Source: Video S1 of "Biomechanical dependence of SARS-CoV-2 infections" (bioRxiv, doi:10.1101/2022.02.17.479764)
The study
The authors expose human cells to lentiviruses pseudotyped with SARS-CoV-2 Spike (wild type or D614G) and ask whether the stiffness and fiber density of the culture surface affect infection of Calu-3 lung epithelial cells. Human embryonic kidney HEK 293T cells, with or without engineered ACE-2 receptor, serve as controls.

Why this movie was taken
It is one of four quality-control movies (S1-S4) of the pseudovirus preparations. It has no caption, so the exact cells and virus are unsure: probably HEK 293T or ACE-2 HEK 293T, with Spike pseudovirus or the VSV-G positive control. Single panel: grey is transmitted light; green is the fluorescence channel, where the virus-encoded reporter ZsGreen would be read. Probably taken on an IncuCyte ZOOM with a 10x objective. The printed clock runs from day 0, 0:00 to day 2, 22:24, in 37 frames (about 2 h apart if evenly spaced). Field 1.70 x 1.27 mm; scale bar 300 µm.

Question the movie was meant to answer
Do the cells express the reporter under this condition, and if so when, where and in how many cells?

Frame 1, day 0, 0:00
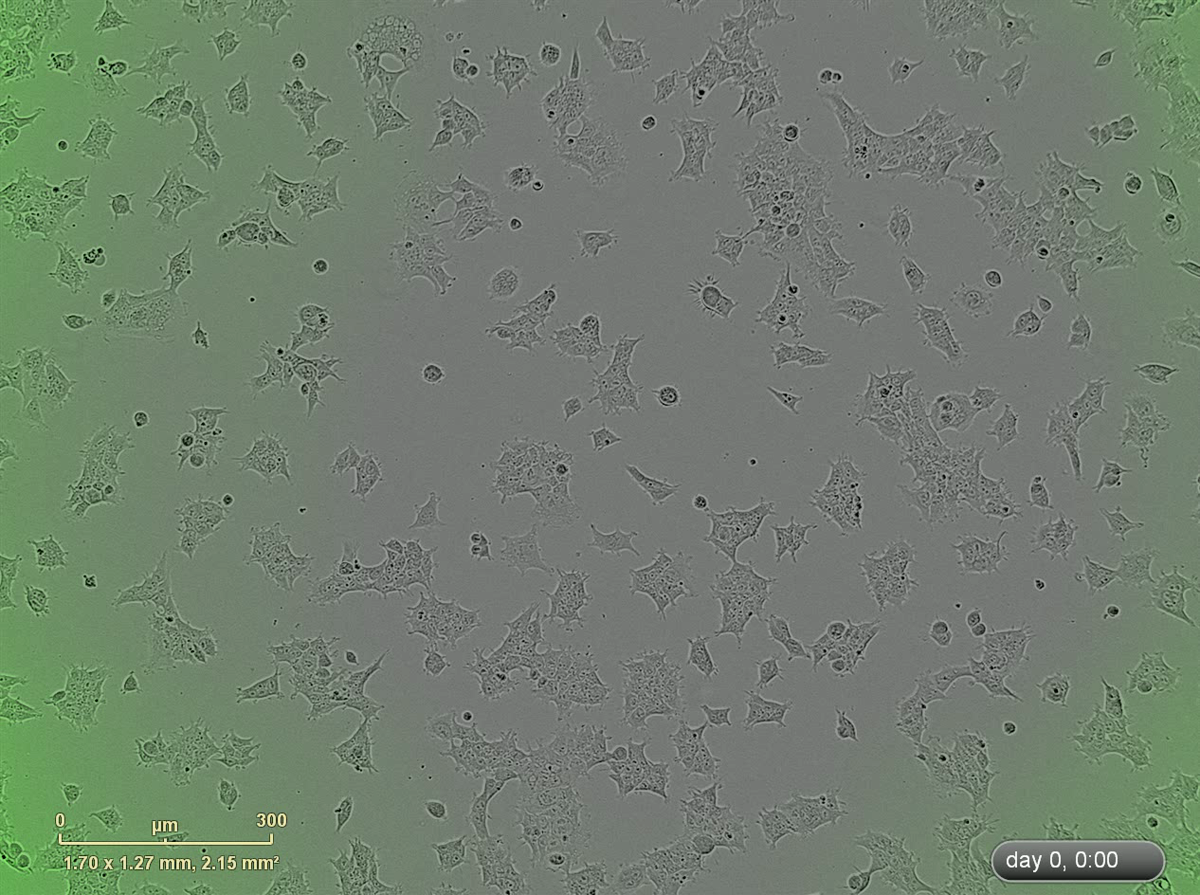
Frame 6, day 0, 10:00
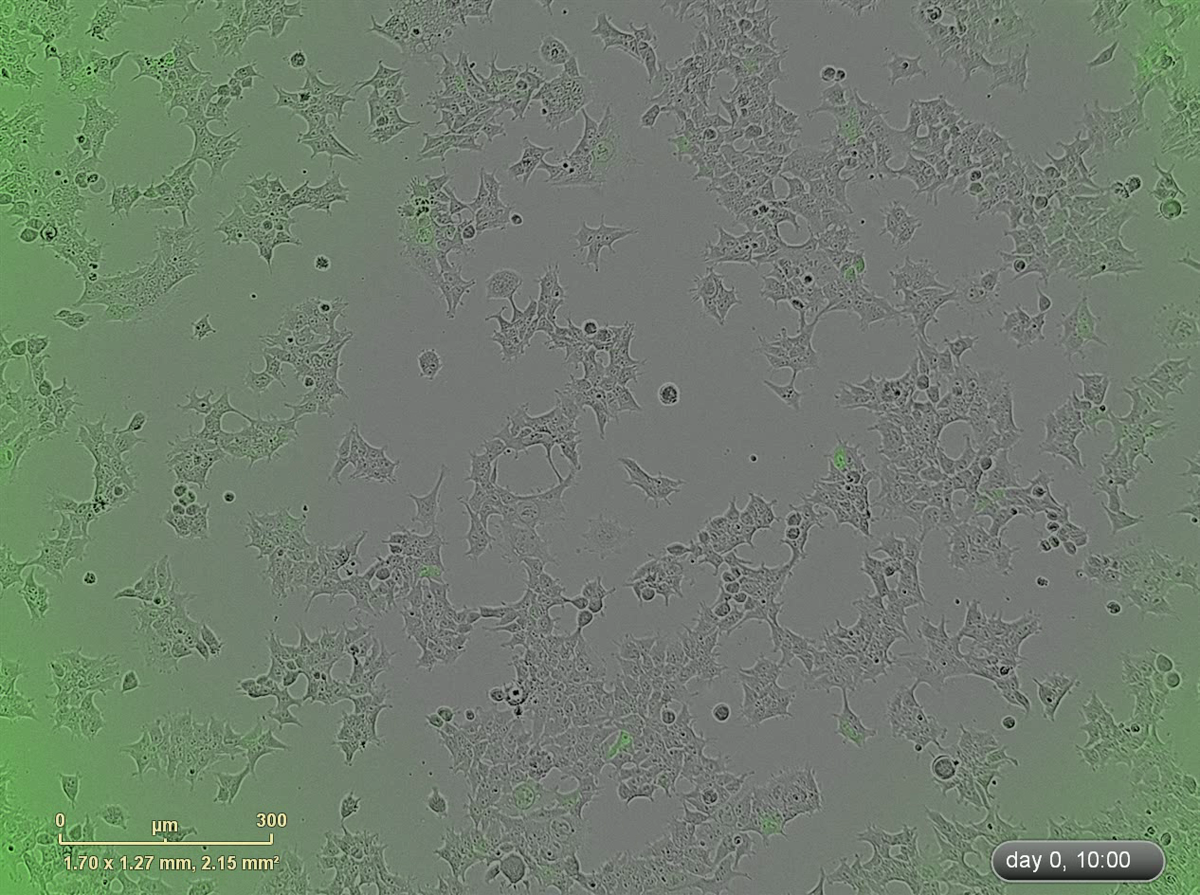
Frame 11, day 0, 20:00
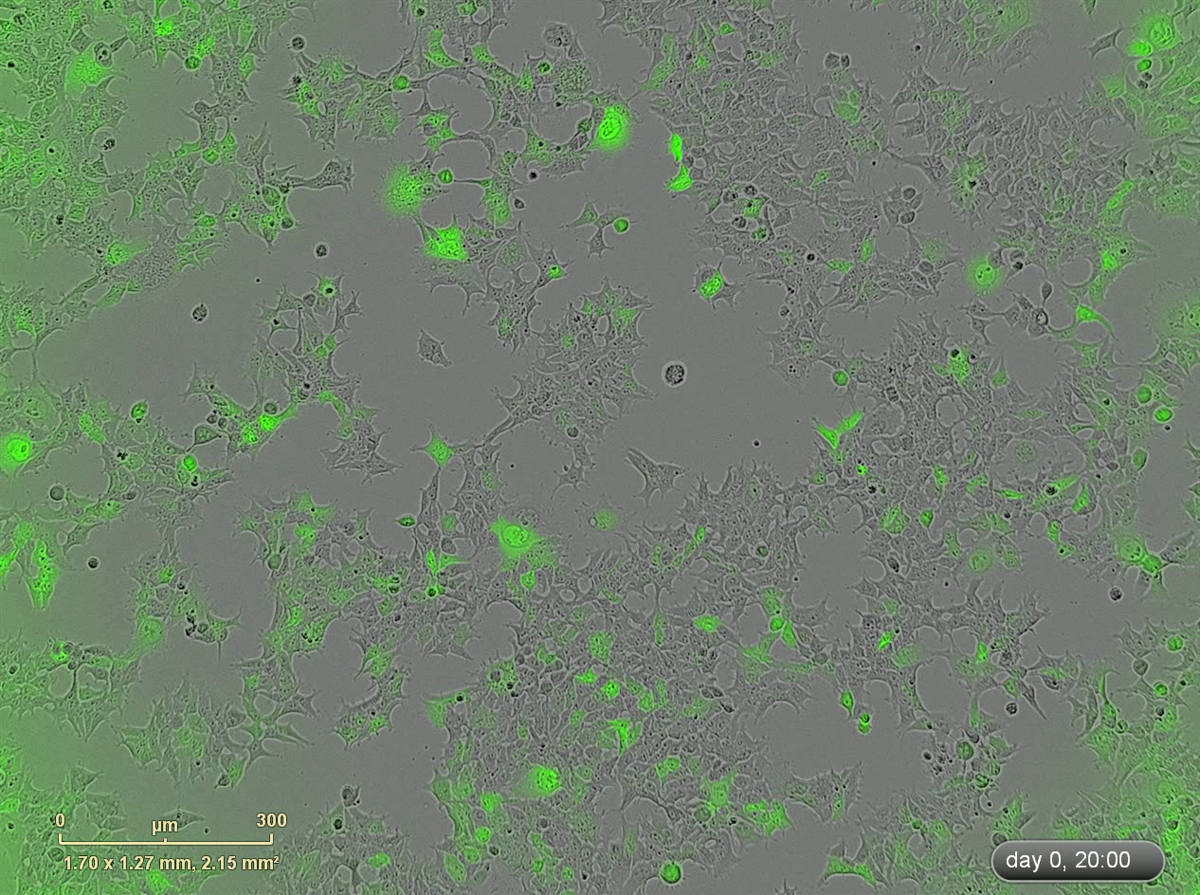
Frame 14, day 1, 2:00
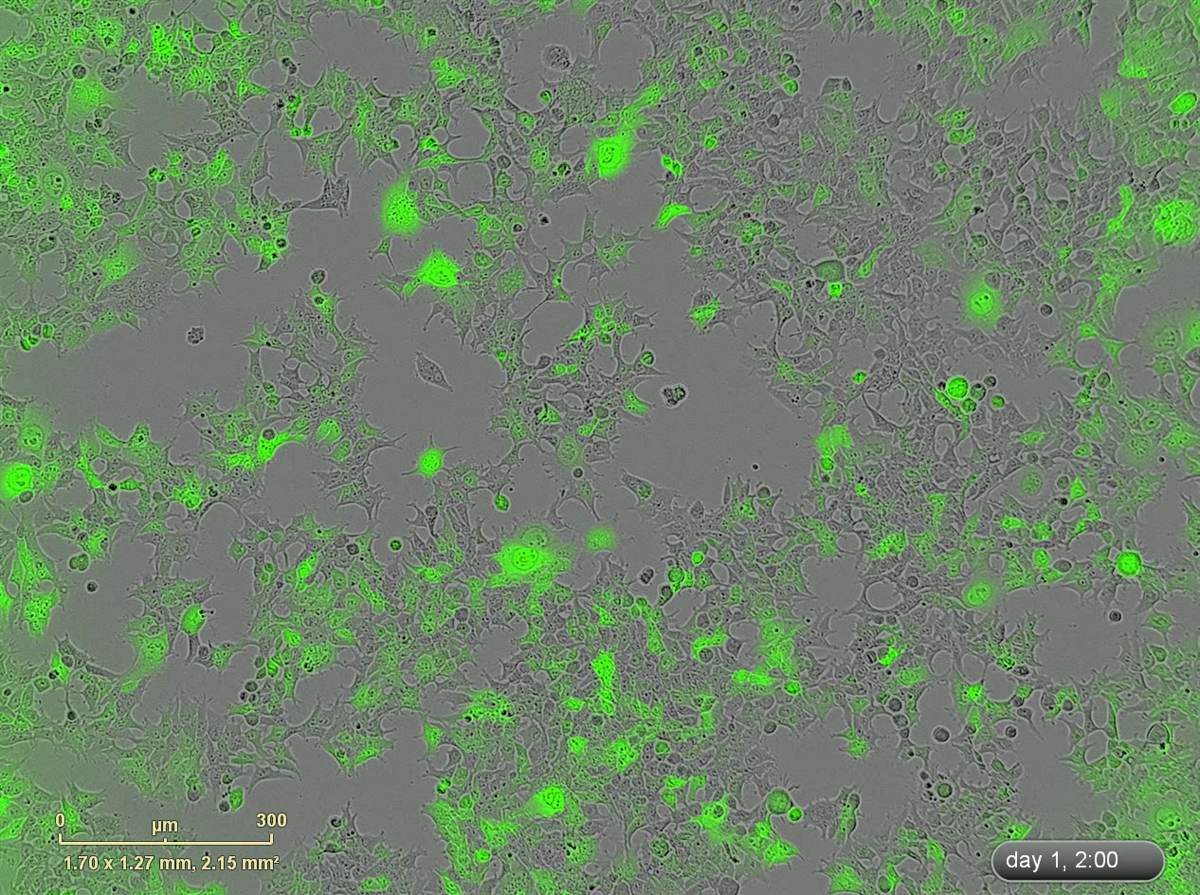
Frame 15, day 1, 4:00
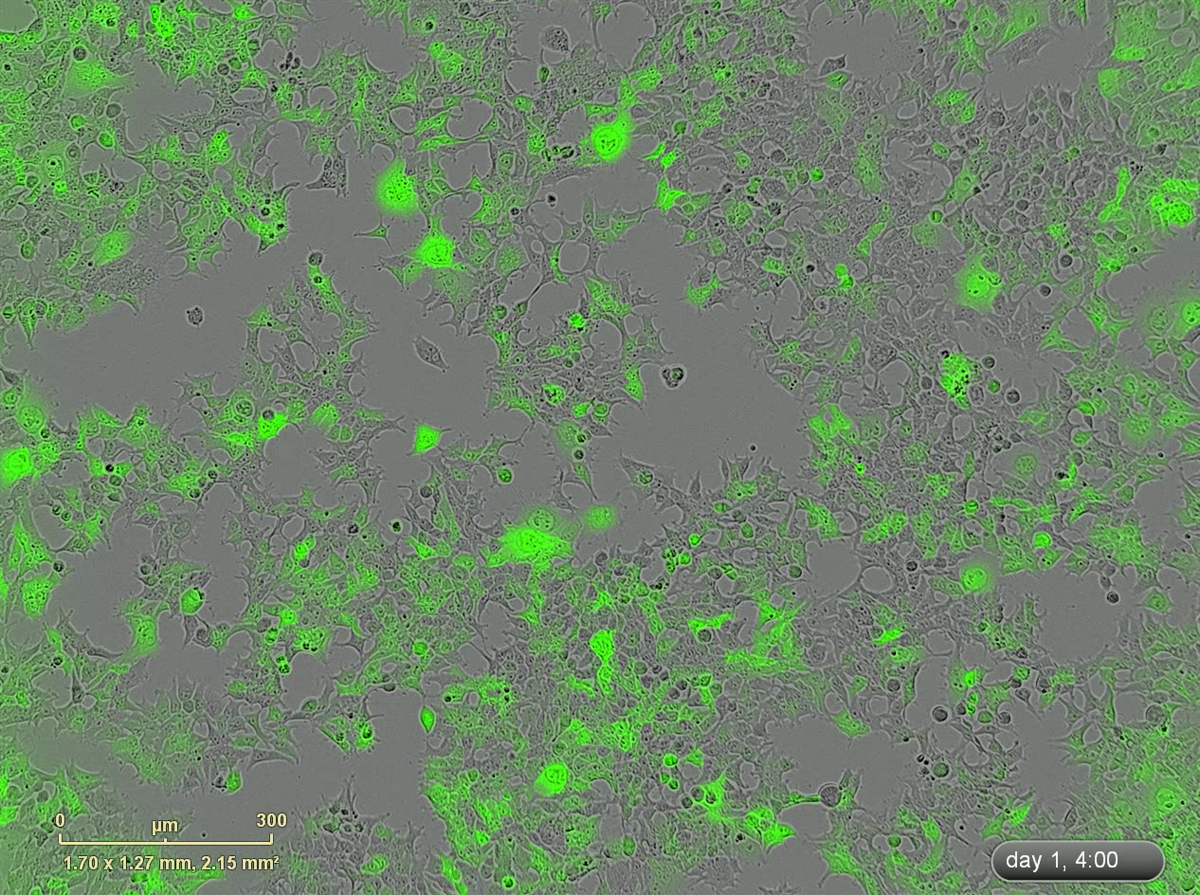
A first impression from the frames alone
Broad, flat cell shape probably precedes visible ZsGreen, and two such cells stay as single bodies to the end. Seen: in frames 1-7 two thin, broad or star-like cells lie apart from the compact islands, at about the places where the intense mass and its dim neighbour later appear. Reporter becomes visible in the first by about frame 8 and in the second by about frame 10. Both then remain recognisable as separate bodies to frame 36, while the sheet fills in around them. Their brightness differs greatly despite similar position and exposure. Established: a larger surface can bind more particles, and HEK 293T cultures contain some polyploid cells. Inference: a pre-existing large, non-proliferating state may favour entry or let ZsGreen accumulate without dilution, rather than infection making cells large. The earlier notes left that order open. The weak points are contrast before reporter onset, the 2 h interval and the unknown time of virus addition.

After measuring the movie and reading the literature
Two flat cells were flat before they glowed
Two cells in a virus-reporter movie were thin and flat hours before they glowed green, but only one was clearly large, the wider link between flat shape and brightness is fragile, and a second movie of the same study did not show it.

The tests that would decide cause cannot be run on this movie: virus addition is not timed, and there is no nuclear stain or vector copy number. Two tests that could be run went against a general rule, and they come first.

In S1, I listed flat cells at frame 3 on grey levels and compared 16 with 12 isolated compact cells at 22 h. Above a green level of 50 were 11 of 16 flat and 2 of 12 compact cells (p=0.009), but the result depends on the cut-off, the choice was not blind, and scoring three lost or unclear flat cells as zero gives p=0.12; also removing three of uncertain identity gives p=0.34. In S3, 3 of 6 flat cells and 6 of 10 compact cells or their lineages turned green, so there is no excess. Of 25 bright patches in S1, about 8-10 began as flat or large-nucleus cells and about 12 as compact ones. Some compact cells started earlier. In S2, none of the 8 brightest patches clearly began as a lone flat cell.

What stands is narrower. Both named cells were thin and dark in green before their reporter appeared, at frame 7 and frame 9. Only the first was clearly large, with a nucleus of about 31-35 µm; its neighbour had ordinary area and flattened during frames 1-5. Only the neighbour stayed one body. The intense mass is two touching cells; the second greens later, rounds up, and merges visually by frame 30.

Persistence is the more suggestive part: 5 of 8 flat cells stayed single to about frame 36, against 0 of 8 compact-origin cells or groups, although some left the crop. Yet one flat cell entered mitosis, and two rounded and re-spread as apparently one body, which hints at failed division.

The explanation I favour, at 0.45, is that a few pre-existing large cells stay conspicuous because they make more reporter in total and do not share it with daughters. That mechanism is inferred. Chance vector dose is close behind at 0.35: two adjacent flat cells already differ two-fold at frame 12.

All four source figures were viewed. None reports this, though the Discussion argues that more spread Calu-3 clusters take up more in total. The nearest opened paper, PMC5094736, links more viruses per cell to earlier onset. What remains new is small: two cells and a fragile one-field association.

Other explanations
(1) Chance vector dose and integration, with the eye drawn to large isolated bodies: 0.35. For: A 152 v C 71 at f12 though adjacent and both flat; bright small cells; S2 and S3. Against: 11 of 16 v 2 of 12 in S1, fragile.
(2) More exposed surface at gaps and island edges: about 0.1. Against: isolated compact c5, c7, c9 stayed dim or late.
(3) Virus contact caused flattening: about 0.05, not excludable for C, which flattened at f3-f5, since virus time is unknown. Against for A: already flat at f1, 12 h before its signal.
(4) Syncytium or other: about 0.05. A shows one body and one nucleus-like outline at f3-f9; whether A and B fuse after f28 cannot be told.
(5) Drift or mistaken identity: rejected for A and C by registration and frame-by-frame continuity; it remains possible for E, F and T. Display clipping limits brightness comparisons after f12.

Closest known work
Nearest paper opened: PMC5094736, Boullé 2016 (passages): time-lapse HIV reporter onset, earlier with more viruses per cell. Same kind of measurement; no link to starting cell shape in the passages read. Left as new: only that two flat HEK-type cells were flat before ZsGreen, and a fragile one-field association.
Source preprint Discussion (opened): larger, more spread clusters take up more in total; Calu-3, endpoint, cluster level.
PMC7291041, Crawford 2020 (passages): same ZsGreen system, VSV-G titre about 100-fold above Spike; no cell-shape result in passages read.
PMC5826275, Russell 2018 (keyword search, no match for cell size; abstract): wide cell-to-cell variation in influenza.
From memory, not opened: Snijder, Pelkmans and colleagues on cell size and crowding predicting infection.

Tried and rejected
General claim that flat cells become brighter: kept only as a fragile S1 association after strict scoring (p=0.12 to 0.34) and no S3 repeat. Flat cells start earlier: rejected. C as a large cell: rejected. Intense mass as one cell: rejected. Automatic outlines: failed for most flat cells. Ten literature searches gave no direct size-and-lentivirus match, weak evidence of absence.

